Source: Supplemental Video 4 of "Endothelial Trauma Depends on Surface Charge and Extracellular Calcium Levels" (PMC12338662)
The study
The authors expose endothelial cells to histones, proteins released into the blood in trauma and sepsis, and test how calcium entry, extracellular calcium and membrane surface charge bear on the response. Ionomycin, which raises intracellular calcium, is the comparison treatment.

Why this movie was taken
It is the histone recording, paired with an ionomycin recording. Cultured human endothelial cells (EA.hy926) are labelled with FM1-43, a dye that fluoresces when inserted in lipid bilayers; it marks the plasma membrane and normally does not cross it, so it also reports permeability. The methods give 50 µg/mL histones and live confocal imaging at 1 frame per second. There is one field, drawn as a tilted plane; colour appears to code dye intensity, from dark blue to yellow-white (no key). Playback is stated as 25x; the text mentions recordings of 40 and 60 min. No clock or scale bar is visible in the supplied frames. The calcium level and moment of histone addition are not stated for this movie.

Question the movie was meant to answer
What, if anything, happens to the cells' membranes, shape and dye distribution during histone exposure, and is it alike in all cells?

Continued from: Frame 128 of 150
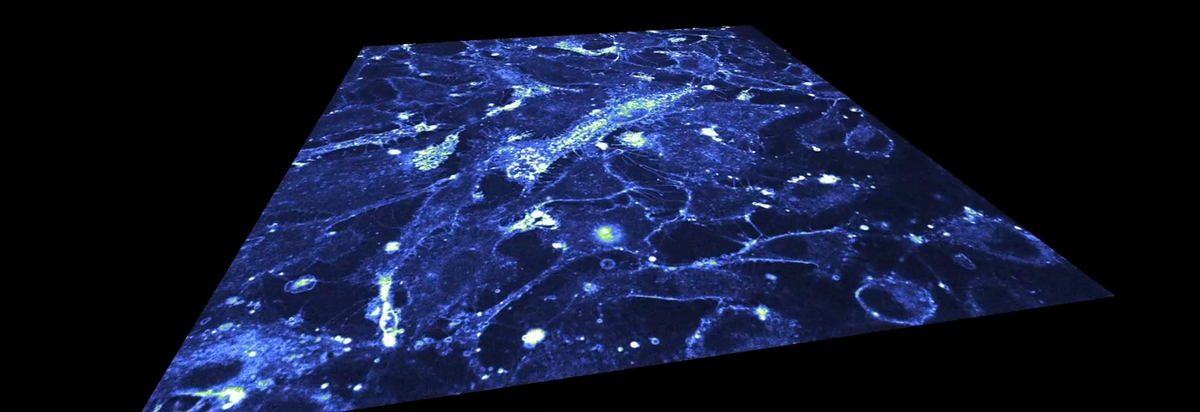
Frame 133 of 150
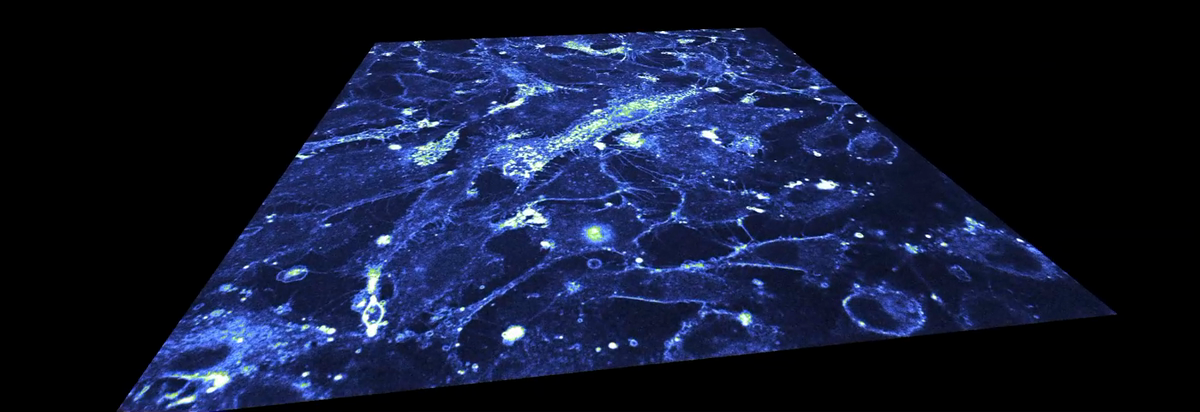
A further margin is responding, while the elongated cell keeps its new hollow compartment open. Beside the cell next to the larger responder, on the side away from it, the fine streaks of FM1-43 grow into a bright granular patch within a few frames. It lies just outside the bright cluster on that cell's border, so it is probably a thin margin pulling in and bunching, with dye possibly reaching membranes inside.

The elongated cell's ring was not momentary. Its dark centre widens over the next few frames, enclosed by FM1-43-rich membrane and pinned between a dense bead at the tip and the still-solid strip above. Its pointed, lens-like outline suggests membrane anchored at both ends. A bleb, which usually rounds up under pressure, is therefore less certain than I suggested; a tethered bleb, a swollen vacuole or a gap between separating folds all remain possible. The dark lumen shows that little stained membrane lies inside in this slice, not that the compartment is sealed.

The earlier strong responders change little, perhaps because their reachable membrane is nearly saturated or the display is near its limit. The large rounded cell and its rounded neighbour still gain granules around nucleus-like areas.

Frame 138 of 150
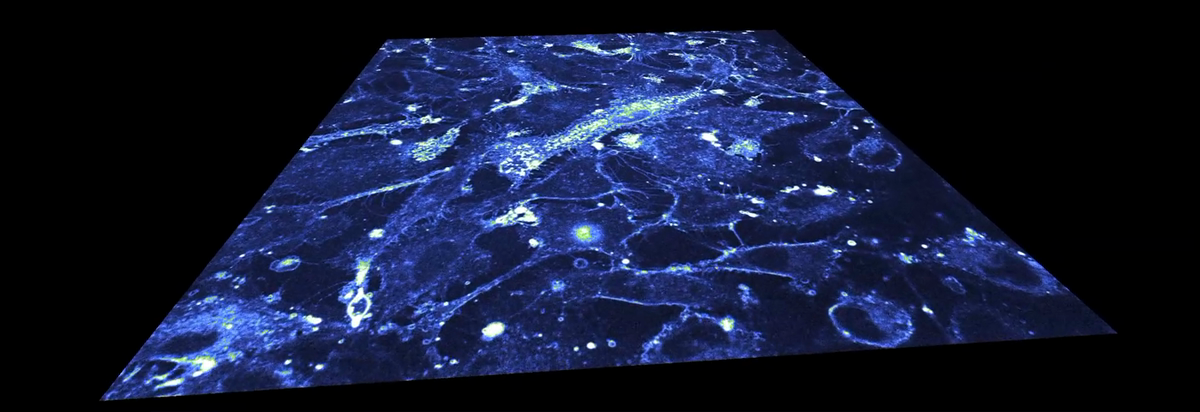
Another part of the crowded sheet responds while the strongest cells level off. A slender process bordering the newcomer's cell gains FM1-43 first along its middle and then in both directions, becoming a bright, beaded cord within about five frames. Fine fibres arch from it across the dark gap beside it. It is probably gathering membrane as it contracts, though dye entering the process could add to the signal.

The margin that lit up beyond the cell next to the larger responder keeps brightening. In the elongated cell, the hollow compartment stays open beneath the solid strip, neither collapsing nor pinching off. Its bounding membrane is stable for now, though that does not separate a tethered bleb from a vacuole or a gap between folds.

The edge cell shows most clearly where the dye sits: dense granular and streaky signal surrounds a sharply bounded, unfilled oval. This fits dye on cytoplasmic membranes around a nucleus, although surface folds could add to it. The rounded cells repeat that layout more weakly and still gain dye. Between the edge cell and the sheet, a thin-walled vesicle-like body keeps its bright inclusion, perhaps shed membrane or debris.

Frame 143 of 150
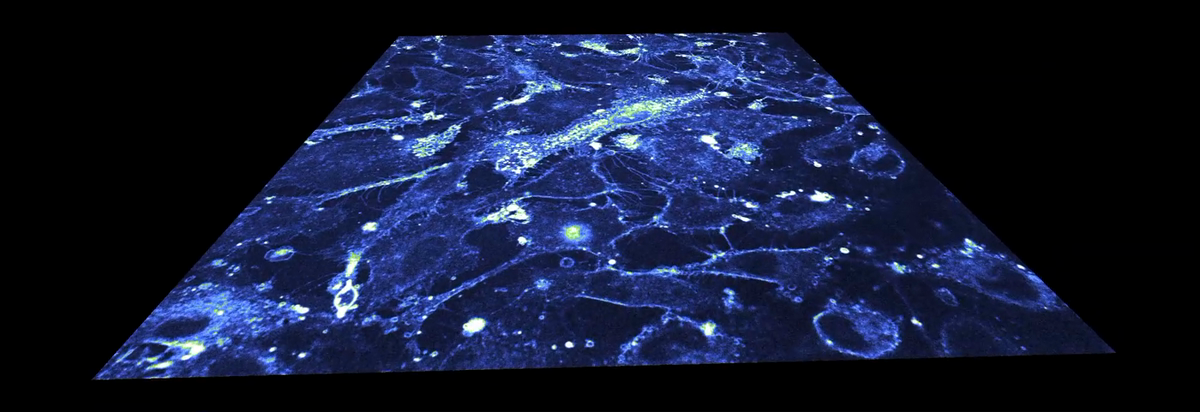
The response is slowing but has not stopped. The strongest responders hold nearly steady: the larger cell keeps its granular body and edge spikes with only a slow gain in its far half, and the edge cell keeps streaky signal around its nucleus-like oval. An open breach would be expected to keep staining internal membranes, so slowing there may reflect resealing, saturation of the reachable membrane, or a display near its upper limit.

New and weaker sites are still changing. Deep in the sheet, close to the border of the field, a contact with short strands gains FM1-43 and grows into a small patch. The slender process that lit up earlier stays bright as signal reaches its end near the newcomer. The smaller rounded cell and a peripheral cell with a punctate border both gain granules around dark, nucleus-like areas, and the large rounded cell does so more slowly.

The elongated cell's hollow compartment holds its shape, probably because its membrane is tethered at both ends. Strongly altered and little-changed cells still lie side by side, so the response remains unequal, but cells that looked unaffected are slowly moving the same way.

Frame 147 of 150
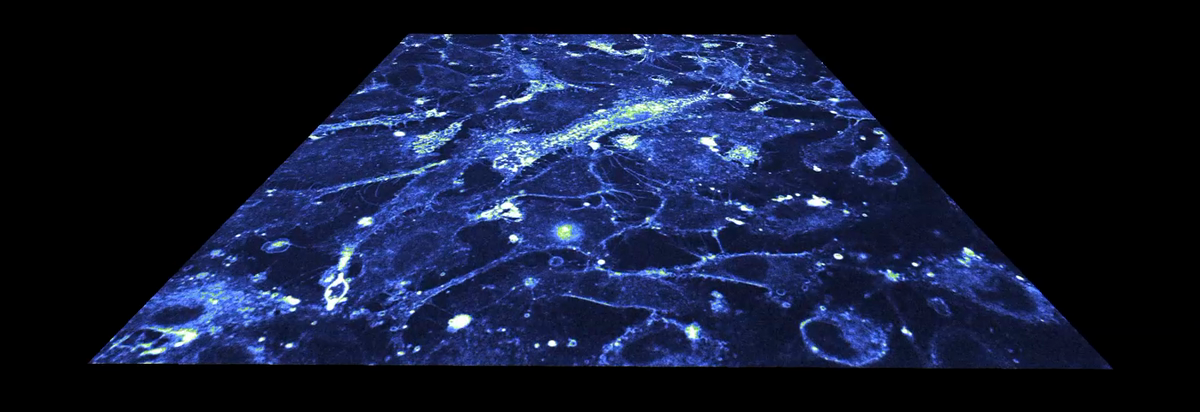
The strongly responding endothelial cells hold steady over this short interval, while weaker ones still gain FM1-43 slowly. The smaller rounded cell continues to fill with granules around its dark, nucleus-like area, and the larger responder brightens along its flank facing the newcomer. This shows a slowing response, not a finished one.

The edge cell keeps dense granules around its unfilled, nucleus-like oval, with thick, dye-rich folds or strands along one side. Dye on cytoplasmic membranes still fits, but nothing here separates entry through a breach or channel from endocytosis or surface folding. The thin-walled body nearby keeps its inclusion and stays in place, and a fine strand appears to extend from it. It may therefore be a tethered bleb or membrane remnant rather than freely drifting debris.

The elongated cell's hollow compartment and the larger responder's granular body and edge spikes also persist, so their altered membranes have not visibly returned to the earlier state. The large rounded cell keeps its dark, nucleus-like area beside a granular one. The lasting differences between neighbours could reflect unequal histone binding, calcium entry or repair, none of which is measured here.

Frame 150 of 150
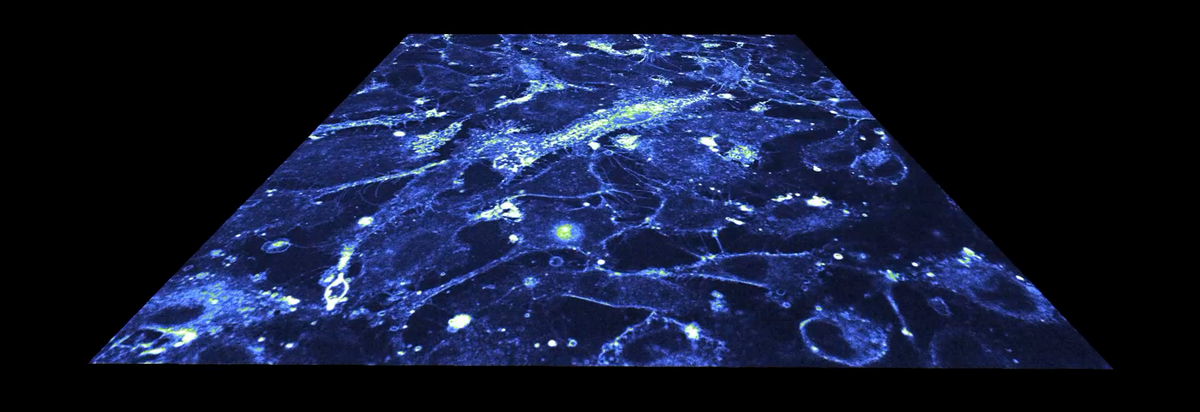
Two more membrane changes begin just before the recording ends. A slender process between the large rounded cell and its neighbour gains FM1-43, going from barely visible to a distinct strand over these few frames, between two bright points. It is probably thickening or gathering membrane as it pulls taut, though it could also be moving into the optical slice. Deep in the crowded sheet, a faint granular haze spreads from beside a bright contact across part of a cell body, much as earlier responders began. Both are seen only at the end, so their persistence is untested, but they show that the response is still recruiting new sites.

The large rounded cell carries broad granular signal over the body beside its dark, nucleus-like oval. This fits dye on cytoplasmic membranes, by leak, channel entry or endocytosis. The strong responders hold steady, including the elongated cell's hollow compartment.

Overall, the movie shows staggered, local membrane remodelling on top of a slower, widespread dye gain that reaches rounded cells too, not a sudden uniform loss of barrier. Why neighbours differ, and whether calcium drives it, cannot be read from FM1-43 alone.

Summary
Endothelial cells use their plasma membrane to keep calcium, and FM1-43, outside. Histones can permeabilise membranes and let calcium in, as shown for H4 in neutrophils [PMC7461478]. Times are frame numbers. A companion video of the same field matches this one frame for frame and is labelled as 30 minutes, so one frame is probably about 12 s.

Through about frame 40, interiors stayed mostly dark while borders dimmed across the field. Dye-rich membrane gathered at an edge contact by 41. The edge cell's body then brightened around its nucleus, and separate patches formed deep in the sheet (41–60). Feathery, striated and granular sites followed within a few frames (62–69). The larger responder filled continuously from both ends (66–122). An elongated cell's margin beaded and thickened (76–93), then a hollow compartment opened within it (128) and persisted. Further sites began around 91, 108, 128, 134 and 139, and two more at 148–150. Rounded cells gained granules slowly throughout the second half.

Locally brightened area grew from about 2% of the field at 60 to 29% at 81, 54% at 109 and 68% at 150. The likely causes are leak, cation-channel entry, endocytosis and membrane folding, in unknown proportions.

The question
Partly answered. Membranes and dye distribution clearly change: borders become beaded, fringed or thickened, and granular FM1-43 builds up in cell bodies around unfilled, nucleus-like ovals (frames 69, 93, 122, 150). Shape changes are mostly local; most cells keep their outlines and contacts, with no obvious mass rounding or detachment. The response is not alike in all cells: onset, intensity and pattern differ, and strongly and weakly labelled cells lie side by side at frame 150. Weak gain is nevertheless widespread. Internal dye supports increased permeability, but channels, endocytosis and surface folds are not excluded. In the ionomycin recording cells start brighter and gain dye over much of the field, so it is not an untreated control. One field with no such control or known addition time cannot prove that histones caused this, or show a role for calcium.

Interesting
1. Neighbours of the larger responder react after it (91, 108), but across 18 sites those closer together did not start at more similar times. Independent thresholds therefore look likelier than a spreading signal. Moderate to low confidence, since sites were chosen by hand. Test: map onset against distance in many fields, with a calcium reporter and gap-junction or ATP-receptor blockers.

2. The larger responder fills from both ends without a visible pause, its middle lagging. Two entry sites, or folding that starts at both ends, would fit. The two-ended pattern is clear; its cause is not. Test: image calcium and a repair marker such as annexin A1 or ESCRT-III alongside an impermeant dye, then block channels or endocytosis.

3. A hollow compartment opens abruptly in the elongated cell's dye-rich margin and lasts (128–150). It could be a tethered bleb, a vacuole or a gap between folds. Its persistence is certain, its identity is not. Test: take z-stacks with labelled actin, cytosol and extracellular fluid, then examine it by correlative electron microscopy.

